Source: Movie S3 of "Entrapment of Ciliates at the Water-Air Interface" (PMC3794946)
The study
The authors film the ciliate Tetrahymena thermophila (wild type, strain CH1, grown in PYD medium) swimming inside the medium and near boundaries, measure swimming speed and cell numbers, and test whether oxygen, gravity or the physical properties of the surface affect what the cells do there.

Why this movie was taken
It shows cells close to a solid surface, for comparison with cells at a water-air interface. Single panel, upright Leica microscope, 10x objective (NA 0.30), phase contrast, greyscale; no fluorescent marker and no added treatment are mentioned. Recorded and played at 22 frames per second; 200 frames, so about 9 s in real time. No clock or scale bar is visible in the first and last frames, and no pixel size is given. The caption does not say what the solid surface is made of, the culture age or the exact focal height. A few text references to Movie S3 seem to mean another movie, but the file number, caption and phase-contrast look agree.

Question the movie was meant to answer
How do Tetrahymena cells move when they are close to a solid surface?

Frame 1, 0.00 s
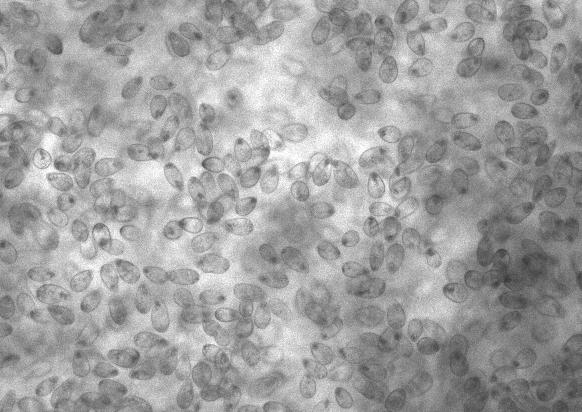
Each oval body is a single *Tetrahymena thermophila*, a ciliate typically about 50 µm long. Rows of motile cilia run from pole to pole, too fine to resolve here. In open medium, dynein-driven ciliary beating in coordinated waves normally pushes the cell forward while it rolls about its long axis, tracing a helix. An oral apparatus near the front sweeps in food. Close to a solid wall, cilia on one side beat in fluid held back by the no-slip surface, or touch it outright. The cell might then turn away, glide along the wall, slow down or stay there, and the movie is meant to tell these apart.

At this moment the population is dense. Hundreds of cells lie at or near the focal plane with crisp outlines, while blurred bodies show others above or below it. Most present an elongated profile, so their long axes lie roughly parallel to the image plane; the few round profiles are probably cells tilted or seen end-on. Headings look mixed, with no shared alignment. Many cells carry a dark spot at one end, often the narrower one, probably the oral region, although food vacuoles could contribute. The cells look intact, but one frame cannot show whether they are swimming, sliding or resting.

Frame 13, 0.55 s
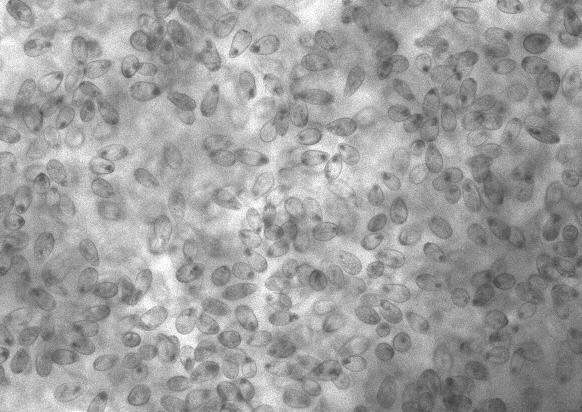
The cells are actively swimming, and those I can follow travel parallel to the image plane rather than stopping. Over this half second they cover roughly one to three body lengths on fairly straight or gently curving paths, which at a typical length near 50 µm would be about 100–300 µm/s. Several stay in focus along the way, so their ciliary thrust is carrying them along a layer instead of straight through it. Neighbours head different ways, and no shared drift moves the whole field, so bulk flow cannot account for this motion.

In several trackable cells the dark-spotted end leads, which supports the earlier reading of it as the anterior, oral region. One end-to-end pair travels and turns together for about 0.3 s, the follower's dark end overlapping the rear of the cell ahead, then comes apart, and the two cells take different headings. Such brief contact fits two cells meeting in a crowd, at the same or slightly different heights, although the last moment of separation of division daughters would look similar.

I see no clear mass reversal or settling. Cell–wall contact and rolling remain unresolved, so this is swimming near the surface, not proven sliding on it.

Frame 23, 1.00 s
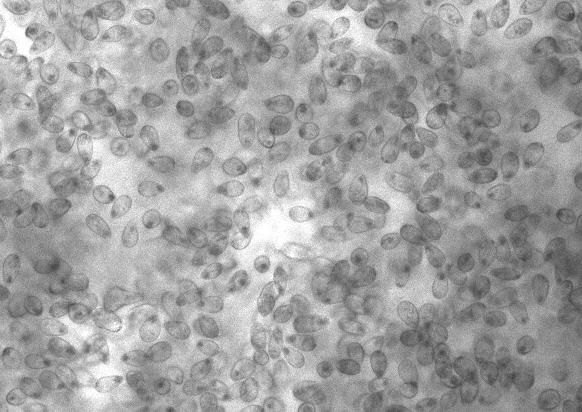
The crowd keeps swimming without slowing, and where cells can be followed the dark-spotted end leads, strengthening its reading as the anterior, oral region. Two neighbours whose spots face away from each other glide apart, each toward its own spot, so each cell's own ciliary thrust, not bulk flow, sets its course. Another covers about two body lengths while its path bends gradually.

A cell can also tip out of profile and then turn tightly. One rounds up around a central dark spot for about 0.1 s, as expected if its oral end briefly points along the viewing axis; this supports the earlier end-on reading. It then tips back into profile, and its oral end sweeps through roughly 120° in about 0.3 s while the body still advances a little over one body length along a curved path. It therefore turns while swimming, without stopping or backing up. Asymmetric ciliary drag near the wall could bend its path so sharply, but so could the coils of a helical swimmer seen obliquely, or flow from close neighbours.

The clearer gap among the cells has moved, probably as cells in and beyond the focal layer redistribute. I see no sustained clustering or settling, and wall contact remains unresolved.

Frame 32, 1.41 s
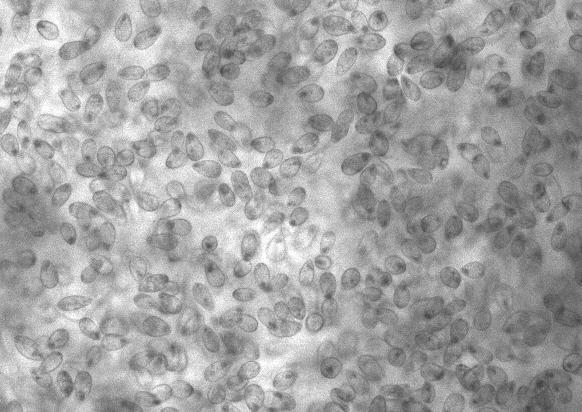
The cells keep swimming at an undiminished pace, and their independent paths are remixing the crowd. The clear gap near the centre stays open for the first fifth of a second, then pale, defocused cell outlines occupy it by the end. Individually directed swimming above or below the focal layer is enough to explain this, without attraction to the spot.

Cells I can follow cover about one to two body lengths, dark end leading. Their courses differ: one drifts steadily along a gently bending path within the layer, while another, crisp at first, blurs as it advances, probably tilting out of focus. So near-surface swimming does not hold every cell at one height.

The tightly turning cell completes a U-turn. Its oral end swings through another 90° in about 0.14 s and slightly further by about 0.23 s, while the body advances roughly one body length. The whole turn, begun in the previous interval, takes about half a second and spans only about one body length, at close to ordinary speed. Steady, one-sided thrust or drag fits this better than a reversal of the ciliary beat, since the cell never backs up; a helical coil seen obliquely would look similar.

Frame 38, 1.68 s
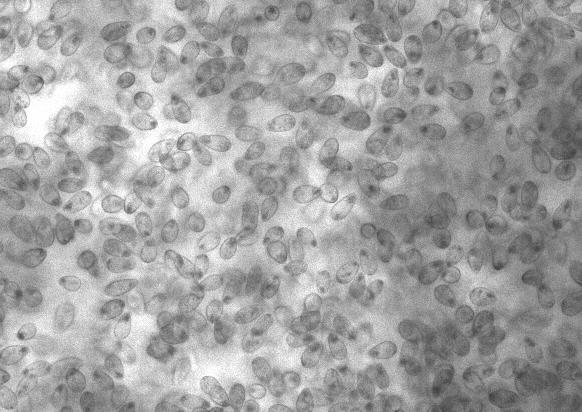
The cells keep swimming at about the same pace, and one of them shows how a cell can rotate into the swimming layer. It starts as a round profile with a central dark spot, then over about 0.1 s becomes oval as the spot moves to one end. It next travels roughly one body length spot first, and its in-plane speed rises as it tips over. This strengthens the end-on reading of round profiles: such a cell looks stalled because its thrust points mostly along the viewing axis. A wall could cause this turn, if hydrodynamic forces or ciliary contact swing an arriving cell parallel to it, but a helical wobble or active turning would look similar.

A neighbour stays in profile and covers about one and a half body lengths on a nearly straight course, dark tip leading. Clear patches open elsewhere as the central one fills, consistent with continued independent remixing. I see no accumulating stationary cells.

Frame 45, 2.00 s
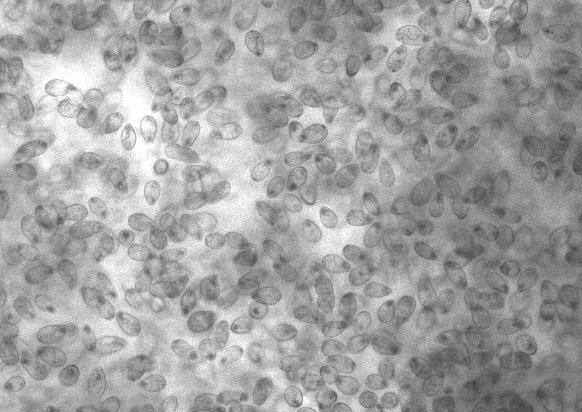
Cells swim at clearly different in-plane rates even within a few body lengths of each other. One slender cell cruises about two body lengths over this interval, its path bending only slightly. Just ahead of its starting point, an oval cell swings its dark, presumably oral end through roughly 60–90° over the first 0.15 s, then creeps forward, netting less than half a body length. This corrects my earlier impression of a uniform pace and steering without stopping: some cells can turn almost on the spot.

Unequal ciliary thrust on the two sides, or cilia catching on the wall, could pivot it. Part of its thrust might also point along the viewing axis. A ciliary-reversal avoidance reaction is less supported, since I see no backing up.

Nearby, a round profile becomes oval within about 0.1 s with little displacement, while another stays round and nearly still for that time. Both fit changes of tilt or end-on swimming, so stillness here need not mean attachment.

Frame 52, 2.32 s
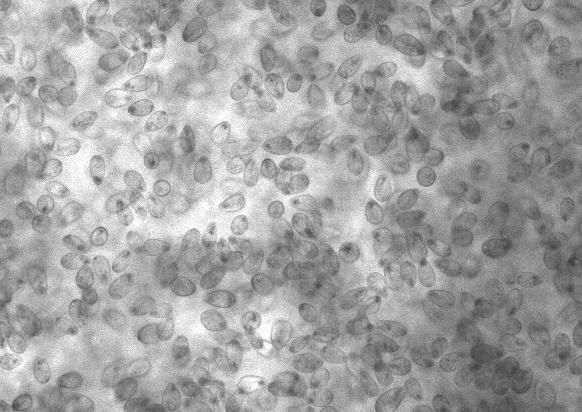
Cells swim both along the focal layer and across it, so near this wall they are not confined to gliding in one plane. One round profile starts as a dark blur and sharpens almost in place within about 0.1 s into a crisp ring with a central spot. That is best explained by a cell moving end-on along the viewing axis. Just above it, a pale oval cell barely moves sideways yet loses its outline, so it probably leaves the layer.

Neighbours in profile cover roughly 0.6–0.8 body length in the last 0.14 s, dark end leading. Another cell swings its dark end through roughly 45–60° over the same time while advancing less than half a body length. That is a second example of near-pivoting without visible backing, favouring unequal ciliary thrust or drag over full reversal; wall contact remains possible.

A denser patch near the centre persists for about 0.2 s, but overlapping layers could produce it, so it does not demonstrate attraction or attachment.

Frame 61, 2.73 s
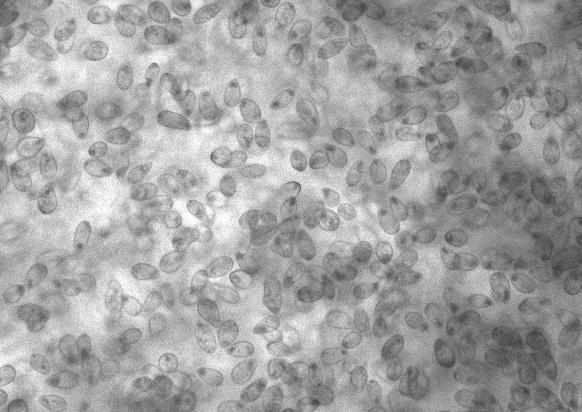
Individual cells can hold a steady, nearly straight run close to the surface. One that stays in profile covers a little over two body lengths in 0.41 s, dark oral end leading, without leaving focus. At about 50 µm per cell, that is roughly 280 µm/s. Its even progress implies that ciliary thrust is not being interrupted by sticking to the wall, although a thin fluid gap and true ciliary sliding would look alike here. A neighbour runs spot first for about one body length in 0.18 s on a different heading.

The sharpened round profile with its central spot barely shifts for about 0.14 s, then appears oval with its spot at one end. This again fits end-on swimming followed by tilting. A nearby round profile without an obvious spot also becomes oval, and may first have shown its posterior end.

The dense central patch has thinned on one side as cells redistribute, further weakening attraction or attachment as explanations for it.

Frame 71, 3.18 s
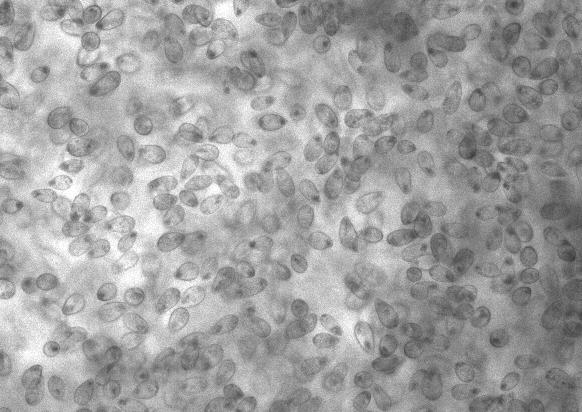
Neighbouring cells can briefly travel side by side near this surface, yet each still follows its own thrust. In the last 0.14 s, three adjacent cells hold nearly parallel courses for about 0.5–0.75 body length each, roughly 200–280 µm/s if a cell is 50 µm long. Two cells nearby also move off together, dark oral end leading. In the same area, though, another cell whose dark end faces the opposite way advances slowly toward that end, so a current sweeping the area is unlikely. Such alignment may be chance in a dense crowd, or brief hydrodynamic coupling between neighbours.

Another blurred round profile sharpens almost in place into a ring with a central spot, so cells still appear to cross the focal layer end-on. A short, spot-tipped cell creeps only about half a body length over the first 0.23 s, probably because it is steeply tilted.

The dense central patch has largely dispersed, as expected for transient overlap rather than attachment.

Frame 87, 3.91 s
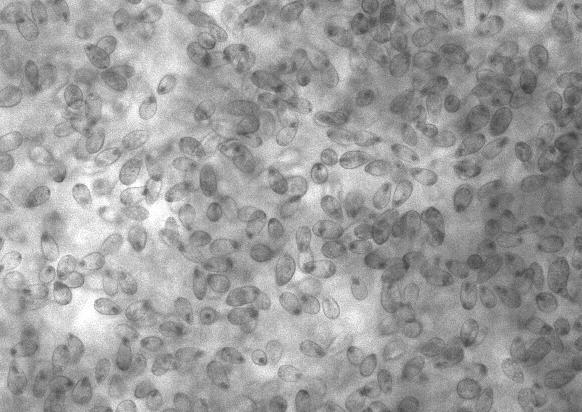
The cells can change heading near the surface without giving up their forward run. One keeps its outline in focus for the last 0.36 s and covers a little over two body lengths at an almost even pace, roughly 300 µm/s if it is 50 µm long. Over that run its course bends by about 40–45°, with the dark oral end leading and the long axis turning to match. This is a cruising turn, unlike the near-pivots seen earlier. A modest, sustained thrust difference between its two sides could produce it, through wall drag, a helical course or flow from neighbours. A brief catch of cilia on the wall is less likely, since the cell does not visibly stall.

Nearby, another spot-led cell advances about one body length in 0.23 s on a nearly straight, largely opposing course, so a local current is again a poor explanation.

A dark, defocused patch near the field's edge disperses within about 0.4 s, as expected if cells outside the focal layer are swimming too.

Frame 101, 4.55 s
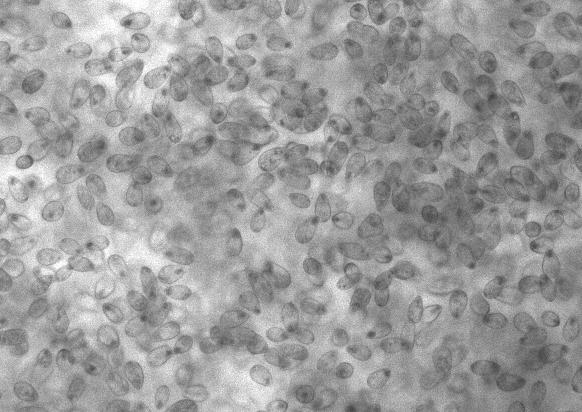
The cells keep up steady forward swimming near the surface. Two adjacent cells that can be followed for the last 0.32 s run roughly parallel, dark oral ends leading, and cover nearly two body lengths each, about 250–300 µm/s if a cell is 50 µm long. A nearby cell with its dark end facing the opposite way seems to advance toward that end, so their shared heading probably reflects independent propulsion rather than a current.

Close by, a round profile with a central spot stays almost in place for about 0.14 s, then becomes more oval, again fitting end-on swimming followed by tilting. Clear patches partly fill as cells redistribute.

At the end, about six cells form a rosette-like group around a dark centre. It was not evident 0.09 s earlier, so chance convergence or overlap of layers is likelier than adhesion; attachment would require the group to persist.

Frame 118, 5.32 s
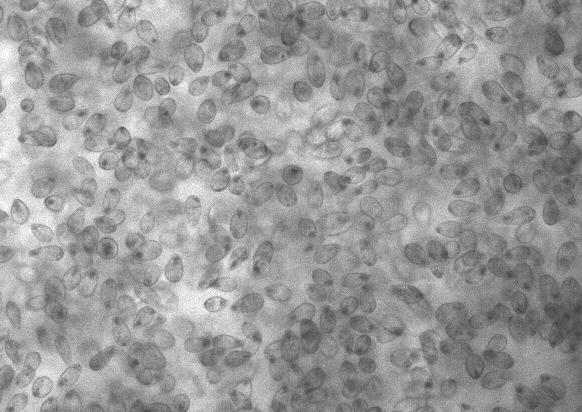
The rosette-like group seen last time breaks up, so it fails the persistence test for adhesion. Its dark centre and ring of cells are no longer recognisable 0.14 s later. Overlapping cells crowd the area for a few more tenths of a second, but by the end it holds mostly pale, defocused outlines. Chance convergence of independently swimming cells at different heights is enough to explain this.

Cells still seem to tilt relative to the focal layer. In one likely sequence, a dark-centred round profile hardly travels while becoming oval over about 0.14 s, and its spot is at one end soon after. Nearby, a blurred round profile sharpens almost in place, again suggesting end-on swimming, then probably moves off. A wall could rotate arriving cells this way, but so could helical wobble.

I see no growing layer of stationary cells, so near-surface swimming continues without visible capture.

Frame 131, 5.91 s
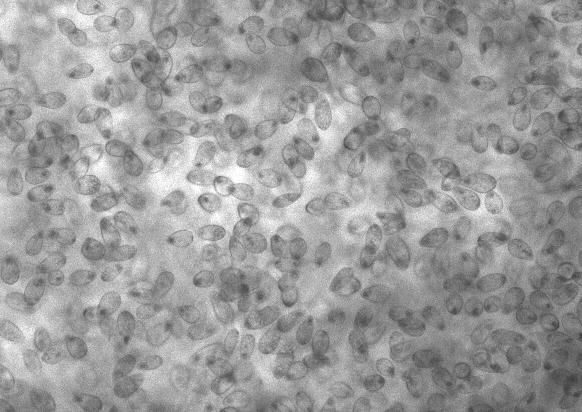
One cell now stays in the same place near the surface by swimming in a tight circle, not by stopping. Its nearly round profile, with a dark spot near the centre for part of the time, can be followed through the whole 0.59 s and remains in focus. Its body makes one small loop in roughly 0.4 s, only about half a body length across, so its in-plane speed along the loop is about 100 µm per 0.5 s at 50 µm per cell, close to that of ordinary neighbours. It then looks more oval, with the spot at one end. A cell swimming freely end-on would soon leave focus, so this qualifies my earlier reading of round profiles as cells simply crossing the focal layer. Its front may be pressed against the wall while it keeps rolling: free *T. thermophila* swims along a right-handed helix while rolling (PMC8531007), and a helix that cannot advance would look like circling in place. Active tight turning is also possible. Adhesion or weak propulsion is less likely, since the cell keeps moving.

Nearby, another cell runs narrow end first for about two body lengths in 0.32 s at an even pace, so local residence does not reflect a general slowdown. I see no cluster growing around the circling cell.

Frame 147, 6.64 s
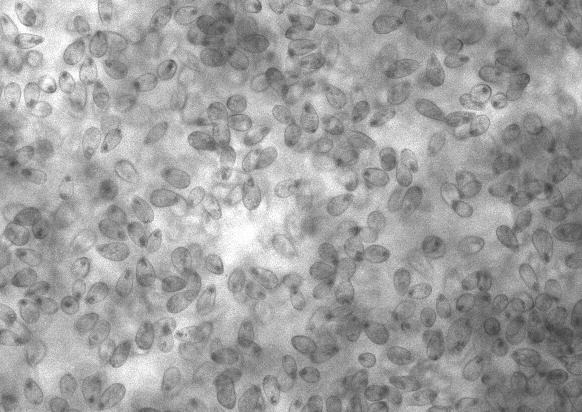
The cell that was circling in place now leaves: within about 0.14 s its profile stays oval, its spot sits at the leading end, and it moves off by roughly 0.7 body length. Its stay near the surface was therefore a brief episode of circling, ended by reorientation, and not lasting capture.

The cells still divide between steady cruising near the surface and movement across the focal layer. One stays in focus over the last 0.36 s and covers a little under two body lengths at an even pace, dark oral end leading and course bending only slightly. That is about 260 µm/s at 50 µm per cell, so its cilia propel it without any visible catch on the wall.

Nearby, a dark blur sharpens within 0.09 s into a crisp ring with a central spot, then probably becomes oval over the next 0.14 s with little sideways travel. This again suggests arrival end-on followed by tilting, from a wall-induced turn or helical wobble.

A dense group beside the widening clear patch is still recognisable after about 0.23 s, though already looser, so overlap in depth remains likelier than adhesion.

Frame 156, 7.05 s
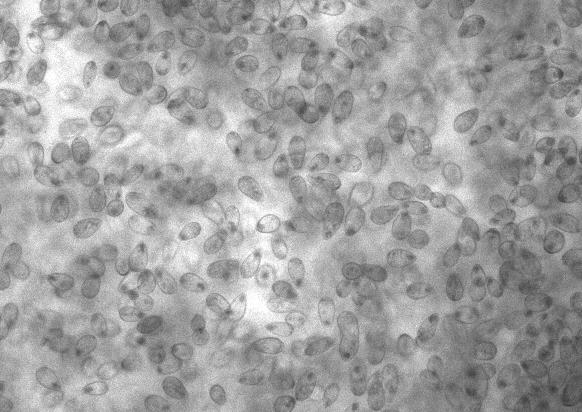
Near this surface, cells swimming at full pace share the layer with cells that barely advance. One cell in profile keeps its outline and its dark oral end pointing the same way throughout, yet it creeps only about half a body length in 0.41 s, roughly 60 µm/s at 50 µm per cell. Steep tilt explains this poorly. Two neighbours come close to its oral end early on, but its pace stays low after they separate, so blocking alone is insufficient. Wall drag, ciliary contact or weak thrust could be slowing it.

One of those neighbours runs on, dark end leading, for about two and a half body lengths, so local fluid is not holding cells back.

Nearby, a dark blur sharpens into a round profile, becomes oval and probably moves off spot first: the end-on-then-tilting sequence again. Beside it, a smaller round profile remains in focus almost in place for about 0.3 s, a candidate for brief holding, though neither contact nor adhesion is resolved.

Elsewhere a waisted body about two ordinary cell lengths long swims as one unit. One continuous outline encloses both halves, and it advances about one and a half ordinary cell lengths in the last 0.27 s with a dark end leading. It is most probably a cell late in division, so cytokinesis does not stop forward swimming.

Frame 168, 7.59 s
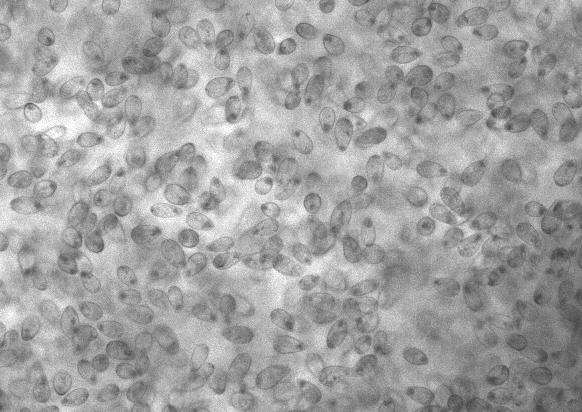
A single cell can slow down and reorient near this surface without stopping. One that I can probably follow throughout starts in profile and swims toward its dark oral end, covering about 1.5 body lengths in the first 0.27 s, roughly 270 µm/s at 50 µm per cell. Over the next 0.27 s it advances less than one body length, while its oral end swings sideways and its profile shortens. It is probably tilting, so less of its thrust acts in the focal plane. Wall contact or unequal thrust on its two sides could cause the turn, but so could a helical wobble.

Nearby, a round profile with a central spot hardly travels for about 0.2 s, becomes oval with its spot at one end, then probably moves off spot first. This adds another case of apparent holding that ends in release.

Dense patches again loosen within about 0.2–0.3 s while another group forms among the same crowd, so I still see no accumulating attached layer.

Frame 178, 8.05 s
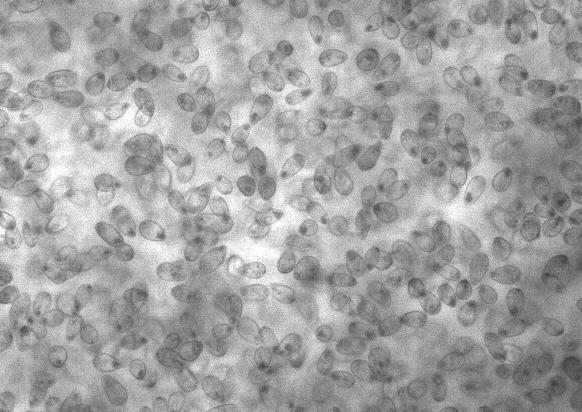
One cell is now almost stalled near the surface although its body lies flat, the clearest such case so far. Its profile and dark, presumably oral end stay visible for the whole 0.46 s, yet it advances only about a quarter of a body length, roughly 30 µm/s at 50 µm per cell. End-on swimming cannot explain this. Its oral end swings slowly through perhaps 30–45°, so it pivots rather than lying locked in place. Ciliary contact with the wall, strong wall drag or weak thrust could each do this, and contact itself is not resolved.

Its surroundings still permit full-speed swimming: a neighbour covers about 0.7 body length in the last 0.14 s, and a more distant cell about 0.8, dark end leading.

Nearby, several cells converge into another rosette around a dark centre, lost as a pattern within 0.09 s. This again fits crossing paths at different heights, so holding seems to affect individual cells, not to build an attached layer.

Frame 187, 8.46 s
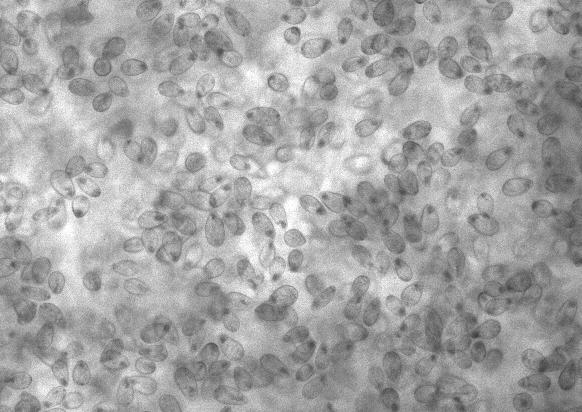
A single cell can tip out of the swimming layer and back without leaving it, so rotation near this surface runs both ways. One that I can probably follow throughout starts as an oval and advances about one body length in the first 0.23 s. It then slows to about a third of a body length over the next 0.18 s while its profile rounds up around a central spot, before becoming more elongated again. Its ciliary thrust has probably swung toward the viewing axis for a moment. A wall turning arriving cells parallel would not alone explain this reversal; helical wobble, active turning or nosing against the wall fit better.

Close by, another cell runs dark end first for nearly two body lengths in 0.36 s, roughly 250 µm/s at 50 µm per cell, bending its course without slowing. It ends overlapping a neighbour, while a third cell beside them rounds up and blurs, probably leaving the layer.

I cannot confidently re-identify the nearly stalled cell, so how long it was held remains unknown.

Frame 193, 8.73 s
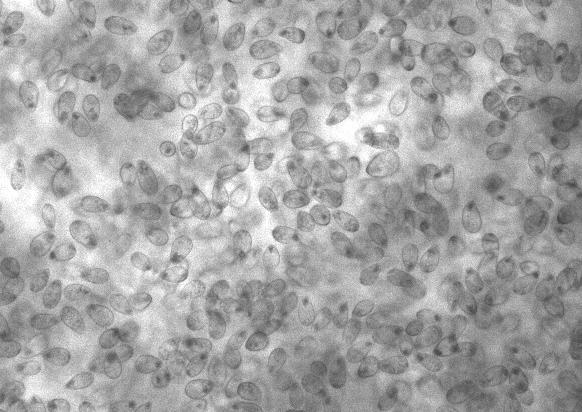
Cells can also enter the swimming layer at a shallow angle, without first turning end-on. One begins as a pale, defocused profile and sharpens steadily over 0.27 s while advancing about 1.2 body lengths, its dark oral end clear and leading by the end. Its ciliary thrust probably points mostly along the layer and only slightly across it, so no abrupt wall-induced turn is needed. The end-on-then-tilting sequence is therefore only one route of arrival.

A cell passing it on a nearly opposite course covers about 1.5 body lengths at an even pace, roughly 280 µm/s at 50 µm per cell, bending slightly without stalling. Just below them, a large oval cell shifts only about half a body length as an overlapping neighbour clears it. Local flow cannot explain these differences; that cell may be slowed by wall drag, ciliary contact or weak thrust.

The dense group nearby loosens again, so brief overlap still explains such patches better than adhesion.

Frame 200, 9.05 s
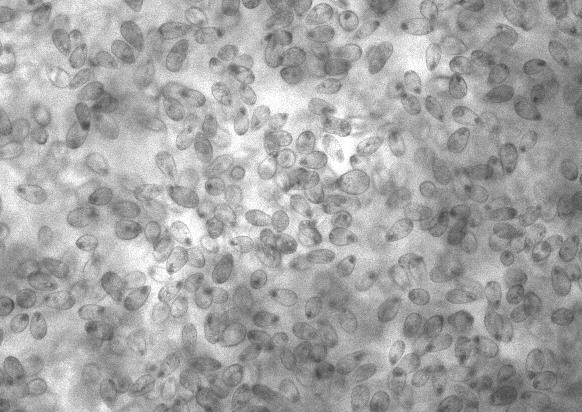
Slow progress near this surface need not mean capture. The large oval cell that I thought might be slowed by the wall keeps its outline and advances without a stop, about one of its own body lengths in 0.32 s, or roughly 200 µm/s if ordinary neighbours are 50 µm long. Its narrower end leads while its axis turns modestly, so its cilia still deliver steady, steerable thrust; this weakens the earlier suggestion that it was caught. It may be a cell well into its growth cycle.

A neighbour follows a similar course, dark end leading, at a similar pace, while another runs on a different heading, about 0.7 body length in 0.14 s, so a shared current remains unlikely. Beside the large cell, a rounder profile becomes elongated while moving about half a body length, probably by tilting.

The movie ends with the crowd still swimming and mixing across depths. Slowing and pivoting affect individual cells, and I see no attached layer form; ciliary contact with the wall is never resolved.

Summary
Each *Tetrahymena* cell propels itself with rows of beating cilia, normally rolling along a helix as it swims (PMC8531007), though rolling is not resolved here. From 0 to 9.05 s, a dense population swam near the surface with mixed headings; there was a slight shared bias in heading, but slow cells did not drift, so individual thrust rather than flow set the courses. Trackable cells led with a dark-spotted end, probably the oral region. Across tracked segments, the typical in-plane speed was about 3.6 body lengths per second, near 180 µm/s if a cell is 50 µm long. The fastest quarter, including steady runs on straight or gently curving paths (2.32–2.73, 3.55–3.91, 6.28–6.64 s), exceeded about 250 µm/s. Others crossed the focal layer, sharpening end-on and then tilting (1.41–1.68, 6.28–6.64 s) or entering at a shallow angle (8.46–8.73 s). One made a U-turn about one body length across (0.73–1.23 s), and another circled in place once before leaving (5.32–6.05 s). A minority pivoted or crept (1.68–2.00, 6.64–7.05, 7.59–8.05 s), possibly through wall drag, ciliary contact or weak thrust; about one tracked segment in twenty was slower than one body length per second. Rosettes and dense patches dispersed within tenths of a second (4.55–5.32 s), fitting overlap between depths better than adhesion. Swimming continued undiminished to the end.

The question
Partly answered. Near the solid surface, most trackable cells keep swimming forward, in many directions, along gently bending paths (2.32–2.73, 3.55–3.91, 4.23–4.55 s). They are not confined to one layer, because cells enter and leave focus throughout (1.41–1.68, 1.91–2.32, 8.46–8.73 s). A few turn tightly, circle, pivot or nearly stall (0.73–1.23, 5.32–5.91, 7.59–8.05 s), but no cell stays fixed through the movie and no attached population builds up. The movie does not show the wall, cilia or cell-to-wall distance, so true gliding on the surface cannot be separated from swimming just off it. Crowding limits tracking, which favours cells that stay in focus; absolute speeds rest on an assumed length, and a fair comparison with the water-air interface needs the companion movies analysed alike.

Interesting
1. A few cells nearly stall, pivot or circle in place while neighbours cruise (5.32–5.91, 6.64–7.05, 7.59–8.05 s). In *T. pyriformis* and *Paramecium*, cilia touching a wall nearly stop beating, which lets cells slide along it (PMC6284593); similar contact, wall drag or weak thrust could act here, and circling could be a helix blocked by the wall. Slowing and circling are fairly certain; their cause is not. High-speed, high-magnification imaging of cilia with interference-based distance measurement would test for contact, and filming at several heights would test wall dependence.

2. Adjacent cells sometimes run side by side (three at 3.04–3.18 s, two at 4.23–4.55 s). This could be brief hydrodynamic coupling, but chance in a crowd is at least as likely. Low confidence. Heading correlations across cell densities, compared with shuffled tracks, would decide.

3. Cells at different growth stages swim together: a large oval cell moves among smaller ones at 9.05 s, and a waisted body about two cell lengths long keeps one outline while it swims and bends as a unit (6.77–7.27 s), most probably a cell in division. This suggests an unsynchronised, growing culture in which swimming may vary with cell-cycle stage. Division is fairly likely, because two chance neighbours would be expected to separate; its stage is not known. Nuclear staining and tracking of synchronised cells would test it.

